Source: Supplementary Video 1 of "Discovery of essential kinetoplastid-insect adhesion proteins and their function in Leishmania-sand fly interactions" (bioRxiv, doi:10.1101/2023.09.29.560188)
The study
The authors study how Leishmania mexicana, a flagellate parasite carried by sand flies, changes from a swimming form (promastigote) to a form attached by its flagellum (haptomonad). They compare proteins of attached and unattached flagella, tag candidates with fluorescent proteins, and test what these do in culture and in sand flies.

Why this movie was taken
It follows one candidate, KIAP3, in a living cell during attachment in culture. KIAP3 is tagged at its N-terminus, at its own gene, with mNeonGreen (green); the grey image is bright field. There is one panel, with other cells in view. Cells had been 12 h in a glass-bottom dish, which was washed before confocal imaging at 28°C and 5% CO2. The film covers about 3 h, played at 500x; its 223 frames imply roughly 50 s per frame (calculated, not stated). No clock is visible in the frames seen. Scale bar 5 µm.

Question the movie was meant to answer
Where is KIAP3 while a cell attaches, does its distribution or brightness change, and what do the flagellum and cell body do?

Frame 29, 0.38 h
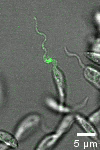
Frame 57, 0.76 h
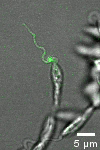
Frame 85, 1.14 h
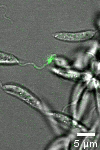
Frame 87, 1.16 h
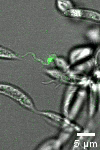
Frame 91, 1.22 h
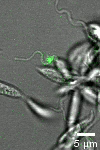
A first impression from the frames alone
A loop only about 1 µm across persists for roughly an hour, tighter than an intact flagellum would normally hold. From 0.34 h the proximal slack folds into a small loop, clear at 0.38-0.77 h and still recognisable near 1.2-1.3 h, while the body pivots through about a right angle. Normal beat bends of an axoneme with its paraflagellar rod are much gentler and transient. Inference: the axoneme or rod may already be broken, softened or missing at the fold, or membrane adhesion may be clamping it. This would put structural remodelling of the proximal flagellum well before the visible shortening of the free end. Loops with membrane fusion are described in other work (PMC10195081), but their timing and mechanics are not settled by this movie.

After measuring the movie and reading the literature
Parasite's whip folds tightly as it sticks
In one Leishmania cell gluing its flagellum to glass, the slack between body and glue point bends into a tight hook for about 50 minutes; because two other cells form loops in long flagella within minutes, the hook is more likely ordinary slack than a sign of a broken skeleton, although no movie marks the skeleton itself.

The decisive test, whether axoneme and rod run unbroken round the bend, cannot be made in any of these four movies, because none marks them. What follows is geometry from single cells.

When a Leishmania cell sticks part-way along its flagellum, a stretch remains between body and adhesion point. The first reader saw this fold into a loop about 1 µm across for about an hour and suggested early damage, or clamping.

The fold is real in this one cell. It is an open hook; a closed loop is not resolved. Its radius is mostly 0.6-0.7 µm, turning 141-169 degrees within 2 µm, against 30-98 degrees in three unattached neighbours and 79-85 degrees in the same flagellum earlier. It is clear from about 0.42 to 1.23 h. The radius is only 2-2.5 pixels in one focal plane, so a three-dimensional path could look this tight.

Early damage is not supported, though not excluded. From 0.04 to 0.24 h the length from focus to free tip grows from 10.0 to 14.8 µm, and total visible length is nearly equal at 0.08 h (18.8 µm) and 0.76 h (17.8 µm). Flagellum has passed a fixed point, leaving a remnant held at both ends. The free arm is shorter by 0.95 h with the hook still present, so the hook precedes shortening but overlaps it.

Other cells help. In Video 2 a closed loop about 1 µm in radius appears within about 80 s in a long flagellum and lasts about 23 min; its neck moves from the body side of the focus, to the focus, to the free arm. In Video 3 a wavy arm closes into a loop. So loops form in 2 of 2 other cells sticking away from the base. In the one cell sticking at the base there is no closed loop in the frames seen, but a lasting bend at the flagellum's exit. Two results cut against simple slack: that bend, and the fact that the two measured loops are wider than the Video 1 hook.

The source paper reports a fixed adhesion point with the flagellum moving freely, and shows this cell and looped cells without discussing loops in the passages found. Earlier work by the same group already describes loops in 7 of 10 attaching cells, a sliding attachment region, later membrane fusion in the loop, and axoneme and rod signals shortening in parallel with the flagellum.

The finding is thus a known adhesion stage with numbers for one cell. Slack is the best explanation (about 75%); local softening stays possible at about 10%. Axoneme and rod markers in three dimensions would settle it.

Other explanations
1. Axoneme or rod locally broken, softened or missing: about 12% as main cause. FOR: tightest bend measured, long-lived, later replaced by swelling. AGAINST: the Video 2 loop forms in about 80 s in a long flagellum; visible length nearly conserved; in PMC10195081 axoneme and rod signals shortened in parallel with the flagellum. None of these tests local integrity in this cell.
2. Membrane contact clamping the bend: about 40% as a contributor. FOR: narrow, lasting loop necks in Videos 2-3; PMC10195081 reports later membrane fusion in the looped area. AGAINST in Video 1: no crossing resolved. Untested.
3. Wider helix or tilted loop projected flat: about 30% as a contributor to the tight radius. One focal plane cannot exclude it; Video 2 loops go in and out of focus.
4. Artefact: under 10% for the existence of the hook (many independent frames and averages), but likely to affect the radius, only 2-2.5 px.

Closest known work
Nearest: PMC10195081 (opened), same species, group and assay. Stage 3: attachment region appears to slide along the flagellum and a loop often forms when adhesion is away from the base (7 of 10 attaching cells). Stage 4: shortening, with membrane fusion in the loop. Axoneme and rod signals shorten in parallel; rod signal not seen in 30% (9/30) of mature cells. Same: loop, sliding, order of events. LEFT AS NEW: only numbers for one cell (radius, duration, length passed through the focus) and one view of a loop passing the adhesion point in Video 2; no new mechanism.
PMC11322530 (opened): published version of the source.
PMC13416946 (opened): KIAP4; cites the five stages; no flagellar loop in passages found.
PMC11520290 (opened): Crithidia attaches near the flagellum base, then shortens; no loop in passages found.
PMC3250385 (opened): rod as a spring in T. brucei; no usable curvature limit found.
PMC8075587 (abstract only): Euglena rod-axoneme mismatch gives non-planar beats.

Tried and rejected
Semicircle matched filter: rejected; it locked on to the focus and body edge and read a synthetic 1.5 px radius as 2.2 px. Guided ridge tracing replaced it, but was not itself run on a synthetic hook. Failed ring fits, unused: Video 2 frame 21, Video 3 frame 38. The remaining three Video 3 fits all give 13 px, probably the outer edge, so the by-eye value is also given. Distal-arm minimum radii below about 0.7 µm in a check include the focus and are unreliable. My first statement that basal adhesion shows nothing comparable was checked on more frames and narrowed: no closed loop, but a persistent proximal bend. 'Well before shortening' is only partly upheld: length holds to 0.76 h and is lower by 0.95 h, with the hook still there.

